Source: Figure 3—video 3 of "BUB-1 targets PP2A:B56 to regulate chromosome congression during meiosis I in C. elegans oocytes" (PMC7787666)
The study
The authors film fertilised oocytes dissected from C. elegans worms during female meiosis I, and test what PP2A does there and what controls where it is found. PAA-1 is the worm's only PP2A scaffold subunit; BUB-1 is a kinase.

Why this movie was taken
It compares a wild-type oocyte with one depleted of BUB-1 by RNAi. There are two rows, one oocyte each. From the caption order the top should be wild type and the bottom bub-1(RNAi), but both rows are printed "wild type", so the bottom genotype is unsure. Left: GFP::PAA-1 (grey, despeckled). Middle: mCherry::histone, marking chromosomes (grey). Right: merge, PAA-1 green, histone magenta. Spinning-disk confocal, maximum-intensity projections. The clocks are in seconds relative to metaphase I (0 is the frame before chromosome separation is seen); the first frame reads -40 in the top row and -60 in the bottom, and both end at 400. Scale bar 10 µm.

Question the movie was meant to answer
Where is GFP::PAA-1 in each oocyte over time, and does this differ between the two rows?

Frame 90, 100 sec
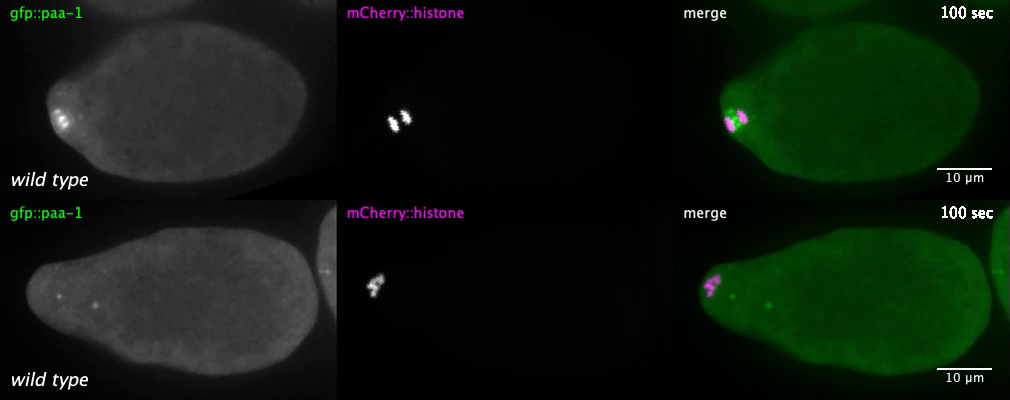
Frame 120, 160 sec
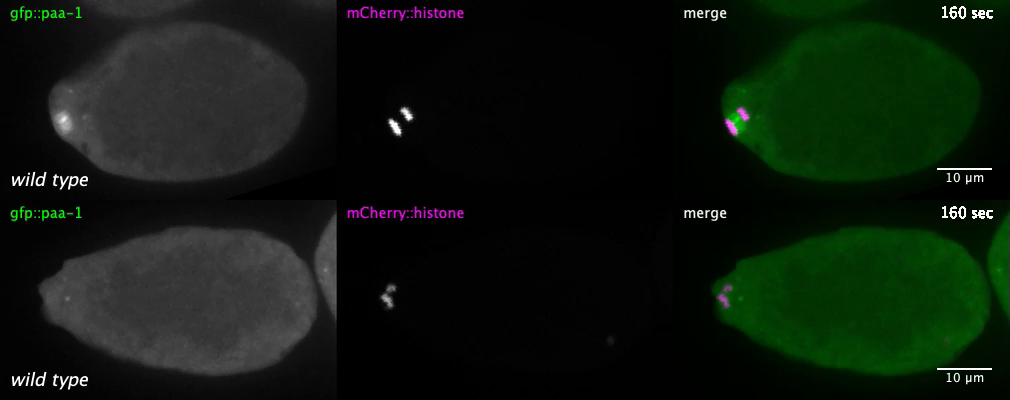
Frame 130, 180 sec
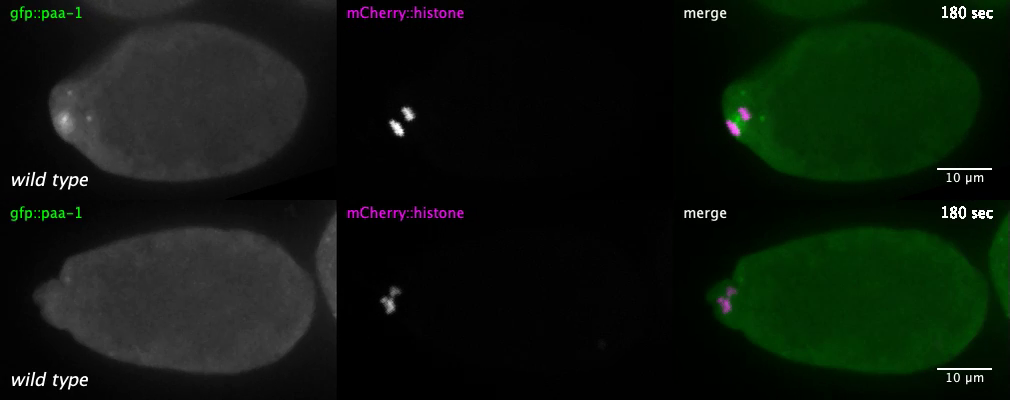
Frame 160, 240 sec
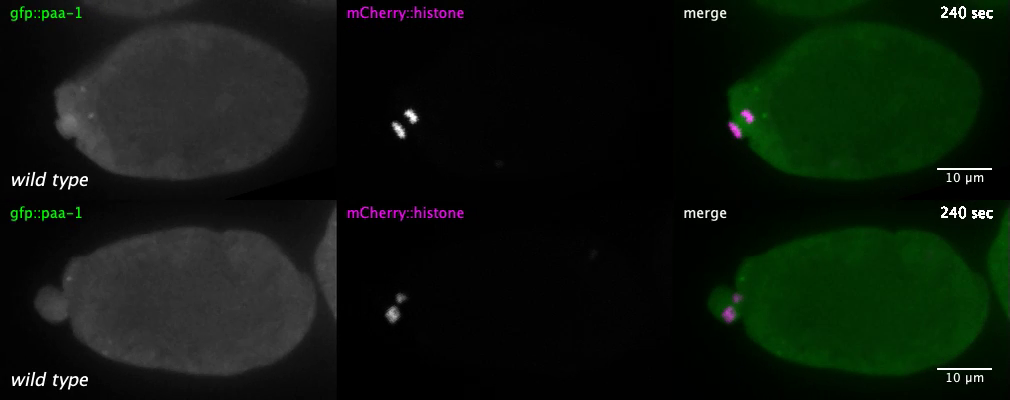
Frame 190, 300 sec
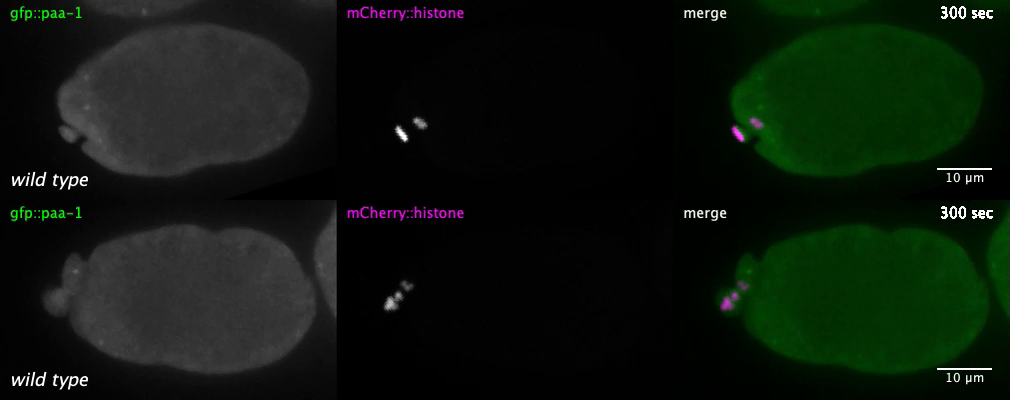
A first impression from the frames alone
Midzone PP2A is mostly lost before the cortex furrows at the level of the gap. The frames show PAA-1 in the gap near its peak to about 140 sec, dimming at 160-220 sec, with about a quarter of its excess left at 240 sec, when the cortex first indents on both sides. The sets gain little distance meanwhile, so the loss follows the approach to cytokinesis more closely than segregation itself. Cytoplasmic PAA-1 barely changes, which argues against bleaching. One inference is that removing PP2A lets Aurora B or other kinases mature the midzone for furrowing; equally, dismantling of the midbivalent remnants could release it passively. This is one oocyte and only an order of events.

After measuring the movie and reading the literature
Midzone PP2A fades around polar body furrowing
In this worm egg most of the phosphatase between the separating chromosomes is gone before the membrane pinches in, but this clear order held in only 2 of 4 normal eggs measured, so the known late-anaphase loss is not shown to control pinching.

The first reader saw correctly. In the top oocyte GFP::PAA-1 in the gap between the separating homologues peaks near 100 s, keeps 93% of its excess at 140 s, and falls to 54% at 200 s, 36% at 220 s and 25% at 240 s. The cortex is smooth to 200 s, barely dented on one side at 220 s and concave on both sides at 240 s. Cytoplasmic PAA-1 falls only about 6%, and the sets gain little distance between 160 and 220 s. One true image exists every 20 s.

Whether PP2A loss controls furrowing cannot be tested here: nothing holds PP2A in place, and there is no furrow or BUB-1 marker. What can be tested is whether the order repeats. A clear lag from half-loss to furrow is present in 2 of 4 wild-type oocytes: this one (205 to 240 s) and Figure 4 video 3 (158 to 220 s). It is absent in Figure 6 video 3 (198 and 200 s, with faint concavity at 180 s when 62% is left). Figure 2 video 1 also furrows with more than half left, but its display is clipped. So one clean case and one weak case break the order. Against my reading, the decline has at least begun before the first concavity in 3 of 3 unclipped wild types; a loose order survives.

Half-loss comes at 3.1-3.8 um set spacing in 4 of 4, near where BUB-1, the tether of this PP2A, is reported to leave the spindle (PMC6679583) and the midbivalent rings are dismantled (PMC6138424). Because spacing is nearly flat then, this tie is weak. I infer, without having seen BUB-1, that PAA-1 leaves with it.

Three oocytes with little midzone PAA-1 first indent at 160-180 s, against 180-240 s in the four wild types. This leaves room for a mild restraint, but there is one oocyte per condition, the clocks are set by eye, and BUB-1 loss alters cortical ingression by another route (PMC10569601). The source reports no polar body defects when the BUB-1 motif mutation removes midzone PAA-1.

The source already says PAA-1 disappears by late anaphase I, shows this oocyte weak at 220 s in Figure 3E, and plots the B56 subunits falling over the same window. Only the comparison with furrow timing is absent from the passages read, and in four oocytes it gives no consistent order.

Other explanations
1) PP2A removal licenses furrowing (about 7%). For: the decline starts before first concavity in 3 of 3 unclipped wild types; three dim-PAA-1 oocytes indent at 160 s (bottom row, bub-1(RNAi) by the Fig 3E match), 160-180 s (BUB-1 L282A,V285A) and 180 s (S283A), against 180-240 s in four wild types. Against: L282A,V285A and S283A indent with 0.77 and 0.56 of their own small peak left; Fig 6 WT also shows faint concavity at 180 s; one oocyte per condition; time zero set by eye; BUB-1 also limits ingression over the whole cortex (PMC10569601); LET-92 depletion blocks most polar body extrusion, opposite to a simple brake but confounded by spindle failure. 2) A shared upstream anaphase signal driving both with variable lag: this is part of the main reading and is not separable here. 3) Dilution as the gap widens (about 4%): spacing is nearly constant at 160-220 s while excess falls from 0.86 to 0.36. In Fig 6 WT spacing does grow during the loss, so dilution could contribute there. 4) Focus or neck geometry (about 3%): histone sets stay sharp to 260 s; may add after 240 s. 5) Bleaching (<1%).

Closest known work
Nearest: PMC7787666 (opened, source): same loss, stated for PAA-1 and plotted for the B56 subunits; it does not time the furrow in the passages read. Left as new: only the loss-to-furrow timing in four wild-type oocytes, which gives no consistent order. PMC6679583 (opened, passages): BUB-1 and SUMO leave the spindle in late anaphase I while AIR-2 stays; PP2A not imaged. PMC6138424 (opened, passages): midbivalent ring complexes are absent by late anaphase; BUB-1 targets ULP-1 to dismantle them; no PP2A in the passages. PMC10569601 (opened, passages): contractile ring forms early in anaphase B; BUB-1 limits cortical ingression. PMC7571700 (opened, passages): ring geometry, AIR-2 and CYK-4 dynamics. PMC10156168 (opened, passages): PLK-1 enriched in the central spindle in late anaphase. No search hit reported PP2A loss as a cue for polar body furrowing.

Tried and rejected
A fixed PAA-1 threshold at furrowing: excess relative to neighbouring cytoplasm at first clear indentation is about 0.55 (this WT), 0.40 (Fig 4 WT), 0.84 (Fig 6 WT), 0.86 (Fig 2 video 1), 0.61 (L282A,V285A), 0.55 (S283A), below 0.2 (bottom row): no common value, though four of the seven lie at 0.40-0.61. Bleaching and gap dilution: rejected for this oocyte. Bottom-row gap fractions are unusable (no real midzone peak; misplaced midpoint late). L282A,V285A keeps a third of its wild-type neighbour's peak excess in my ROI (53 vs 167), which includes chromosome-linked signal, so it is not a clean zero. Late curvature values are contour noise at deep folds; only onset was used.

